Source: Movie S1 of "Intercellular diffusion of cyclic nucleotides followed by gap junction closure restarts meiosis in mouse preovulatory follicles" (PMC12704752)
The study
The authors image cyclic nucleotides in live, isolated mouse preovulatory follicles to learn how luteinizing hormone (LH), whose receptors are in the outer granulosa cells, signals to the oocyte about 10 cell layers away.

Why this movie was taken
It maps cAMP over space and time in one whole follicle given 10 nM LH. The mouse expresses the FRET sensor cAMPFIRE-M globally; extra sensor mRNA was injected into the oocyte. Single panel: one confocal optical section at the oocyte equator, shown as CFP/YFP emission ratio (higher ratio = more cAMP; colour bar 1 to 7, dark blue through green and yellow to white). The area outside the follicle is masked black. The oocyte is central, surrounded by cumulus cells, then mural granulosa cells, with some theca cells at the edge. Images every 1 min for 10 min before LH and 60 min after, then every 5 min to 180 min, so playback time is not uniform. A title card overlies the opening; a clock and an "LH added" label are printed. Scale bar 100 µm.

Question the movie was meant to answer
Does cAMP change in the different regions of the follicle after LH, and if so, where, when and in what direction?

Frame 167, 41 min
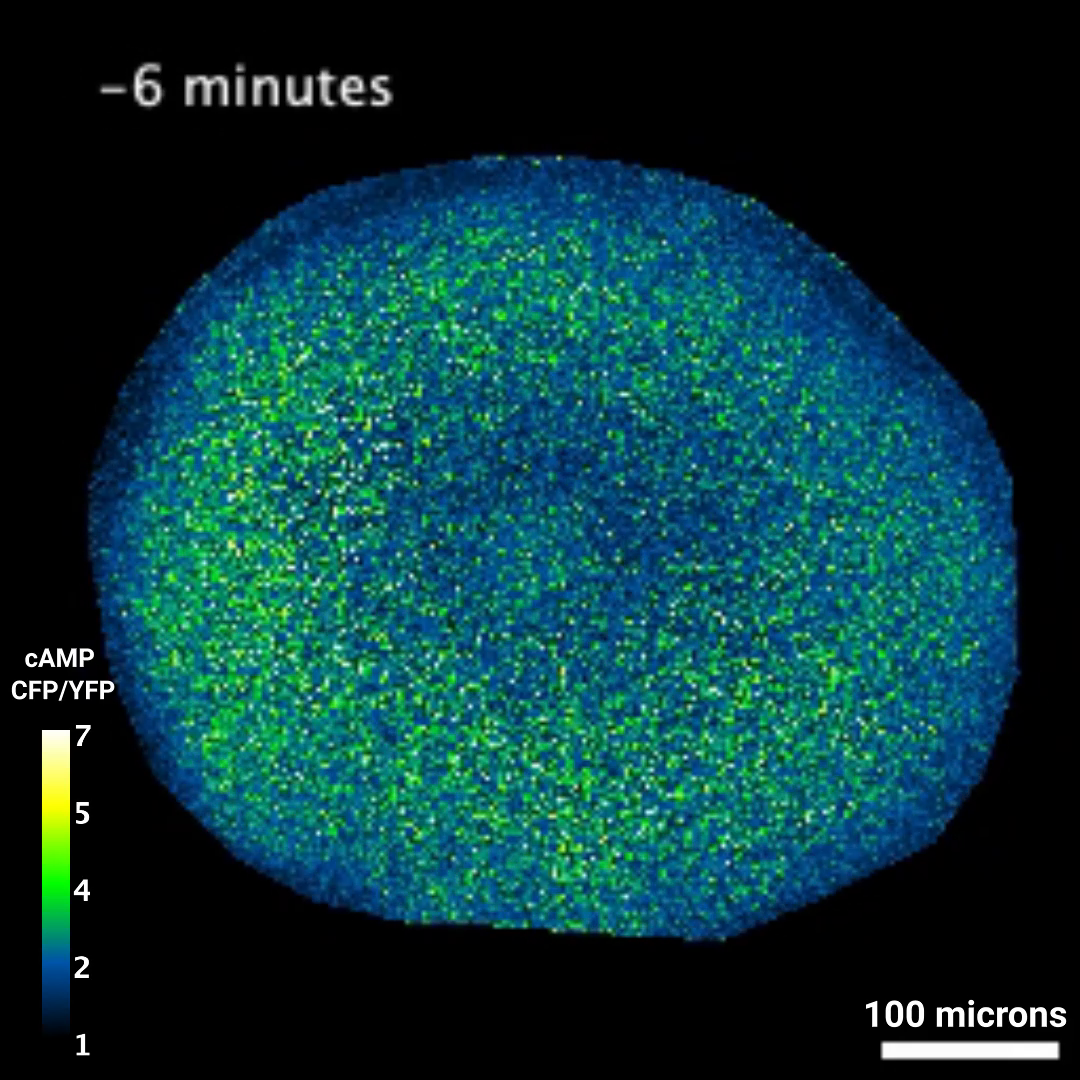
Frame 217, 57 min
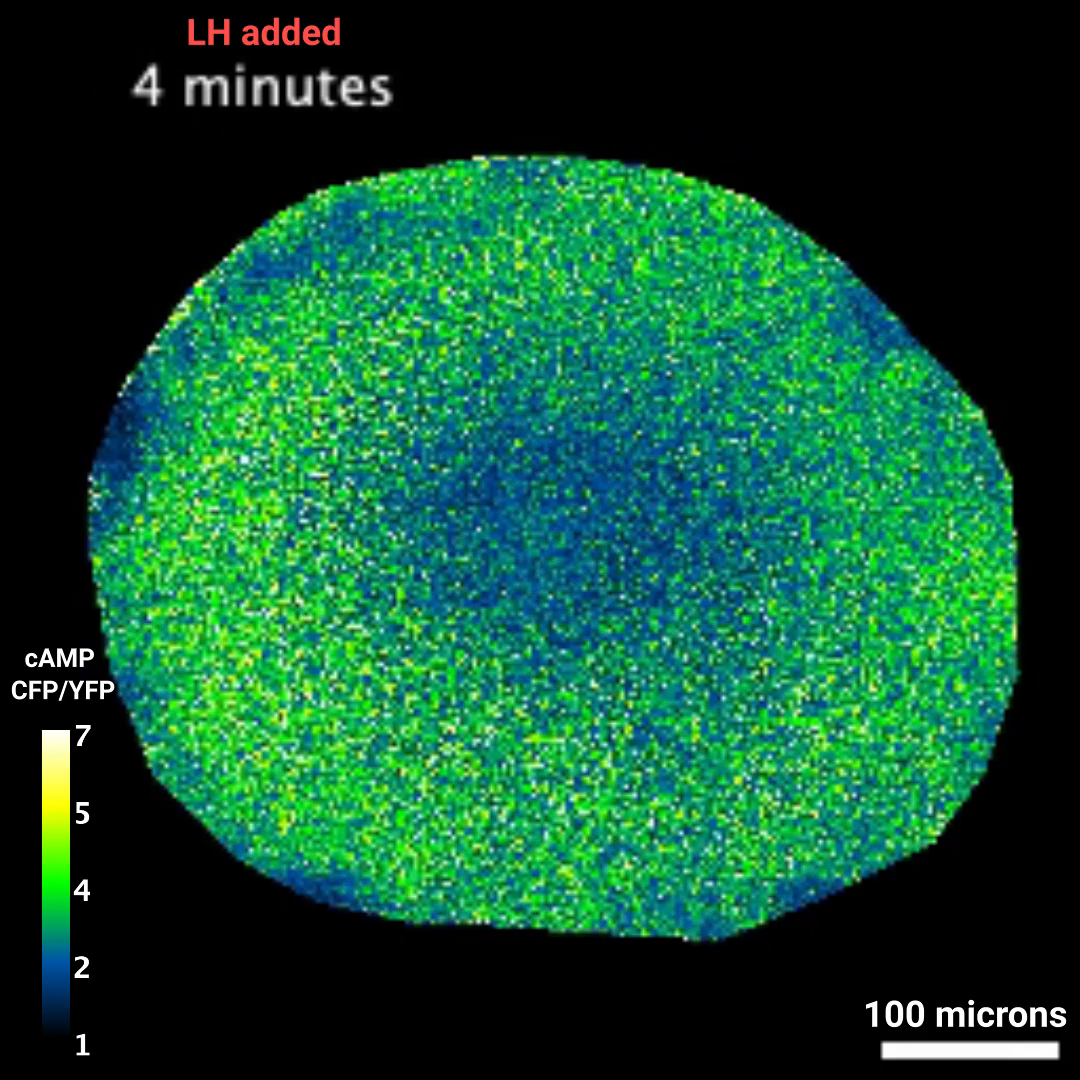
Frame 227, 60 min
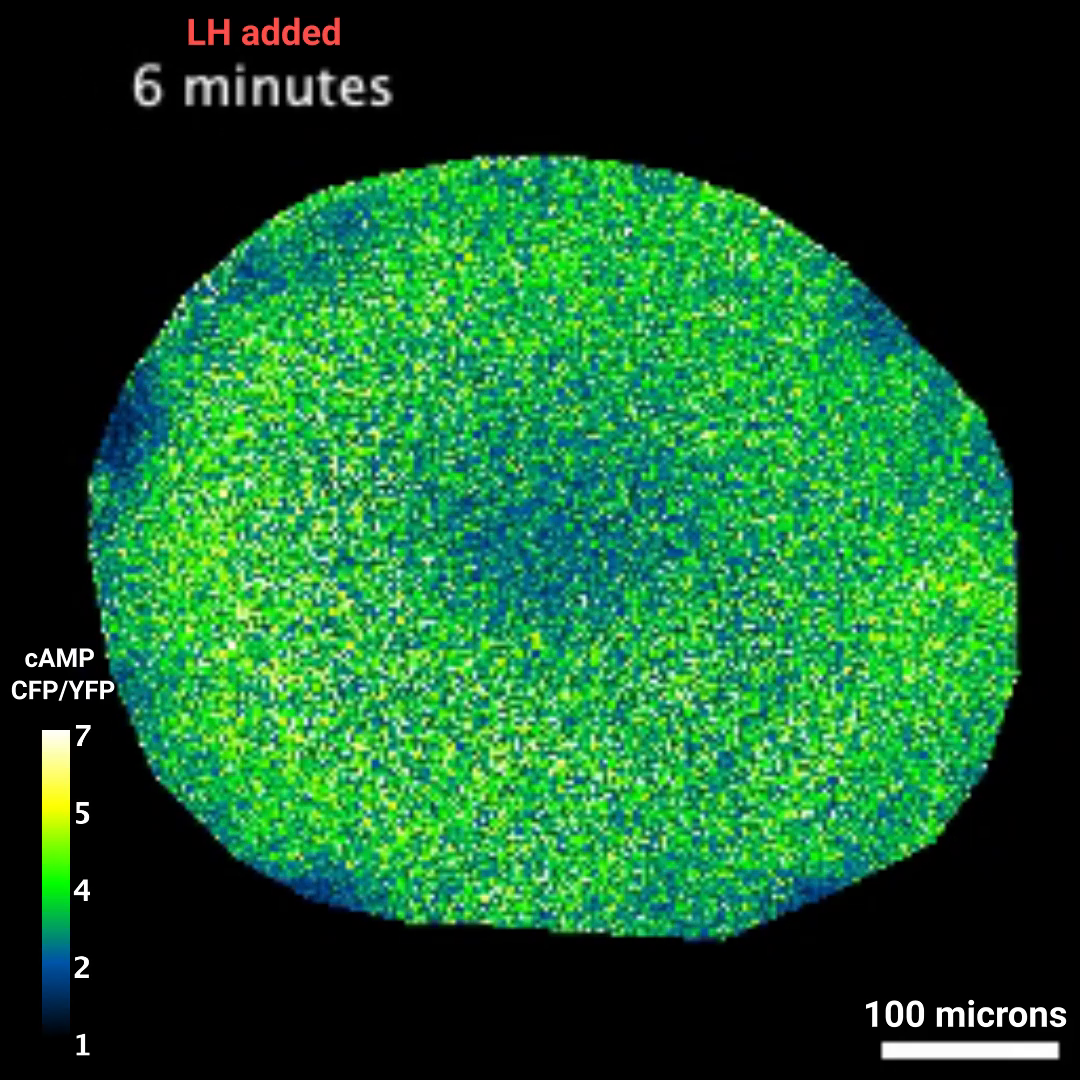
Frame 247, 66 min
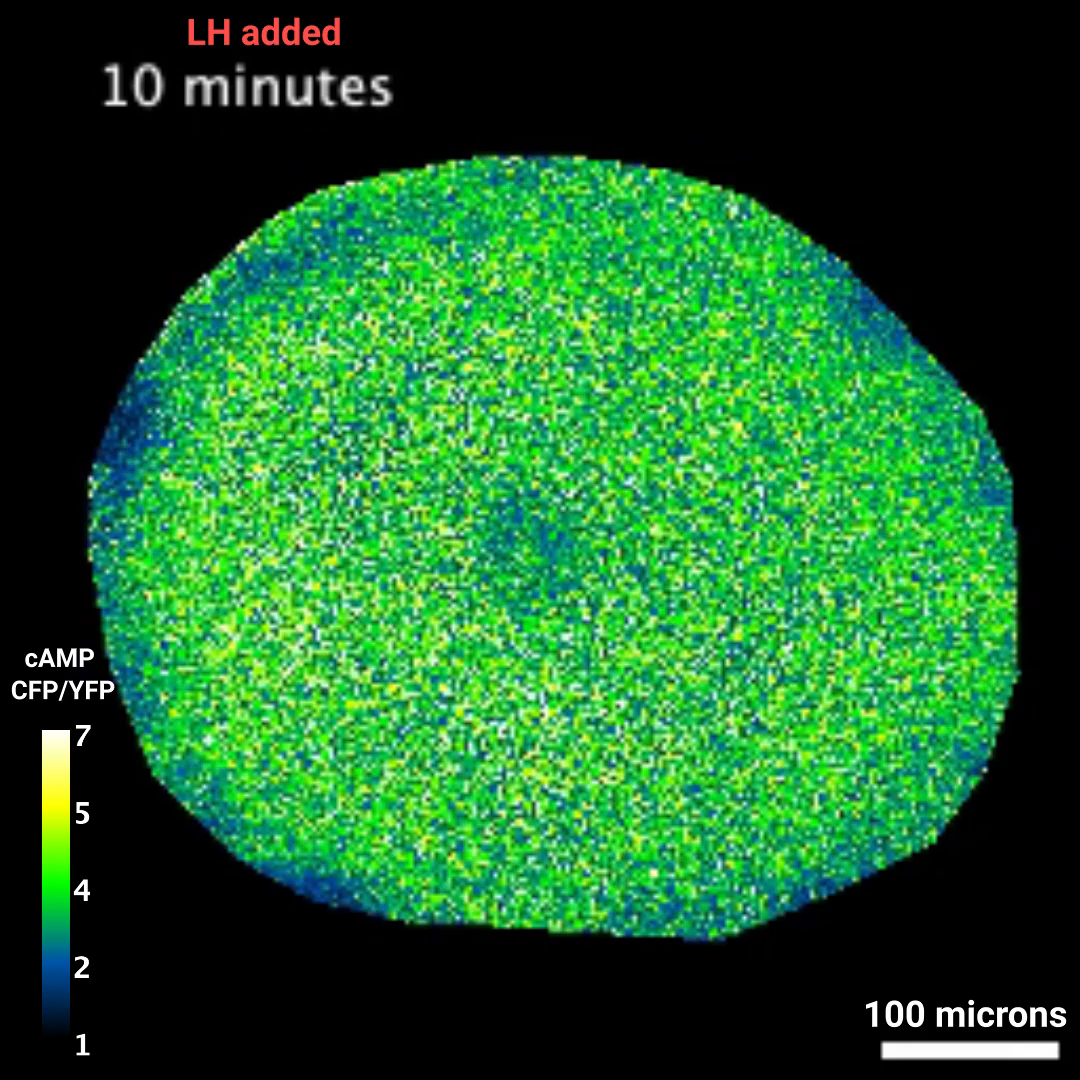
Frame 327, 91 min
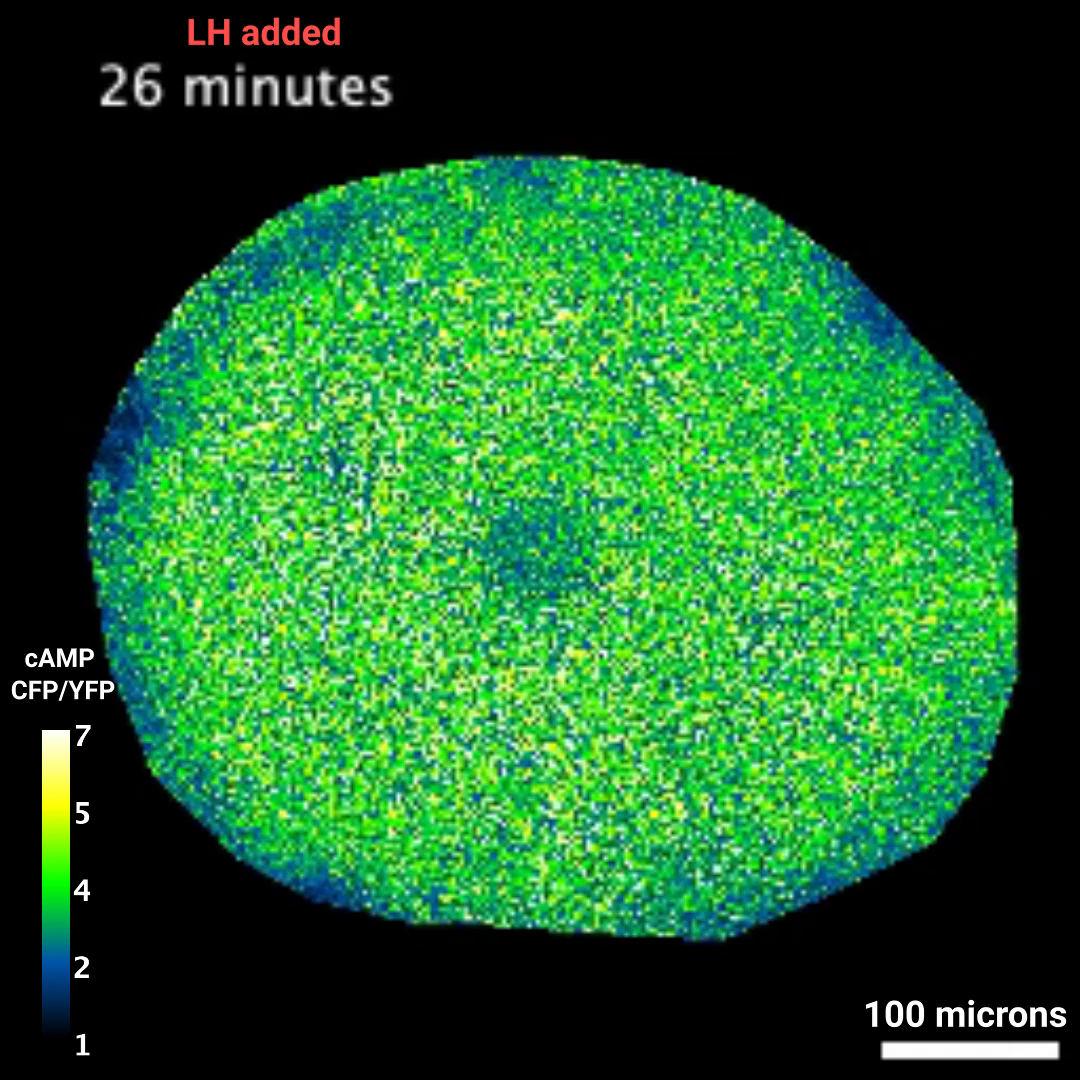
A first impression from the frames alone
CAMP spreads inward across the follicle in minutes, with only a one to two minute lag at the oocyte surface. Seen: the rise starts in the outermost responding cells by 2 min. The low core then shrinks from about 210 µm at 4 min to 160 at 6, 120 at 7, 100 at 8 and about 75 at 9 to 10. The core radius thus shrinks by roughly 10 to 20 µm per minute with no obvious slowing. The oocyte trails the cumulus only slightly. Established: LH receptors are restricted to mural cells and cAMP can pass gap junctions. Inference: the junctional network, including projections through the zona, carries cAMP well over about 10 cell layers. A relay through secondary signals or slow penetration of LH to sparse inner receptors could give the same order.

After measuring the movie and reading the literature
Hormone signal crosses ovarian follicle to egg within minutes
In one follicle, after luteinizing hormone is added, the messenger cAMP rises first in the outer cells and reaches the central egg about four and a half minutes later, a result the source paper already reports in 30 follicles and explains by diffusion through gap junctions.

Luteinizing hormone acts on outer granulosa cells, yet the cell that must respond is the central oocyte. The first reader saw cAMP rise from outside inward and inferred passage through gap junctions.

What cannot be tested here comes first. There is one movie of one follicle, without a blocked control, local cAMP source or labelled hormone. Mechanism therefore rests on the paper's data.

The order of arrival is seen. I recovered 95 time points and converted colour to ratio. Half-rise comes at 2.85 min in outer mural cells, 6.0 in cumulus and 7.4 in the oocyte, in strict order in 8 of 8 sectors (7 of 8 with finer bins). Pre-LH drift is negligible. The oocyte trails cumulus by just over a minute, as the reader said.

The reader's speed is not confirmed. The dark core's diameter depends on the cut-off, and a core existed before LH. The half-rise contour crosses the granulosa at about 51 µm/min and averages 17 µm/min from cumulus to oocyte centre. It slows. Because the follicle is flattened to about 200 µm, signal may also enter from above and below, so these are apparent speeds.

Gap-junction dependence is well supported by the authors' control: with carbenoxolone the mural rise persists, cumulus falls to about 30% and the oocyte rise nearly vanishes. That disfavours slow hormone penetration. An EGFR relay is disfavoured because the early oocyte rise survives EGFR kinase inhibition.

One measurement goes against simple diffusion. Inner cells end at a higher ratio than outer mural cells (cumulus 4.31, inner mural 4.45, outer 3.99), whereas my fitted model predicts a lower inner rise. The paper plots the same inversion in its mean of 30 follicles and both examples in Fig. S3. Optical or sampling bias could explain it, or local production or slower breakdown could add to diffusion. The timing fit shows compatibility only and arrives early beside the oocyte. Projections through the zona are anatomy from elsewhere.

None of the main finding is new. The abstract states diffusion to the oocyte within about 10 min, Fig. 2B gives half-times of 2.9, 5.5 and 7.1 min, and Fig. 5 draws the route. A junction-borne messenger, possibly cAMP, was proposed earlier. Left over is a radial arrival curve from one compressed movie. The outline is right, the speeds wrong, the junction route supported but not proven to be diffusion alone, and the conclusion is already the source paper's own.

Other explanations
1. Junction-dependent relay, or local production/reduced breakdown added to diffusion (another small messenger, or cAMP promoting cAMP). For: also blocked by carbenoxolone; explains the higher inner plateau. Against: no constant-speed sharp front; no direct evidence. ~13% as main carrier; could contribute.
2. Slow LH penetration to sparse inner receptors. For: same outside-in order. Against: carbenoxolone spares the mural rise but nearly removes the oocyte rise; receptors lie in mural layers near the basal lamina. ~4%. LH delivery may still set part of the mural onset.
3. Secreted secondary signal such as EGFR ligands. Against: with EGFR kinase inhibitor AG1478 (17 oocytes) the early oocyte cAMP rise is kept, larger and longer (Fig. 4B); carbenoxolone sensitivity. ~1% for EGFR, ~1% for others.
4. Optical bleed or focus shift at perfusion. It may blur profiles, and mural signal above and below may contaminate the centre. Against: ordered delays in 8/8 sectors, selective loss with carbenoxolone. ~1%.
5. Threshold artefact: accounts for the reader's core diameters and speed, not the order.

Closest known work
Nearest: PMC12704752 (source; opened): same order, half-times, explanation and gap-junction block. Left as new: only the depth-resolved curve from one follicle.
PMC7310599 (commentary on Baena et al. 2020; opened): LH receptor in only some outer mural cells; a small molecule, possibly cAMP, proposed to spread through junctions; no oocyte cAMP imaging.
PMC6362238 (opened passages): projections with gap junctions cross the zona; anatomy, no cAMP.
PMC13627737 (opened passages): LH-induced EGFR-ligand signal between follicles; different signal and timescale.
Not opened (not in the open collection): PMC7574965 and PMC4418852, known only through citing text. The source's ref. 7 (earlier cAMP imaging with carbenoxolone) and ref. 19 (tracer diffusion) were not read either, so prior art may be nearer than listed.

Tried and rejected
Core-diameter tracking as a speed measure: changes two-fold with threshold. Median-based half-times: decoded values cluster, giving cumulus 4.4 instead of 6.0 min. Drift by phase correlation: noise-dominated, not interpretable; authors registered the movie. First profile script crashed and was rerun. Sphere model with 60-µm source: worse fit, rmse 0.056, D 19. The diffusion model's amplitude prediction: contradicted by the higher inner plateau. My earlier statement that order holds in all 8 sectors for every fine bin was too strong: 7 of 8 at 25 µm, 8 of 8 by region.

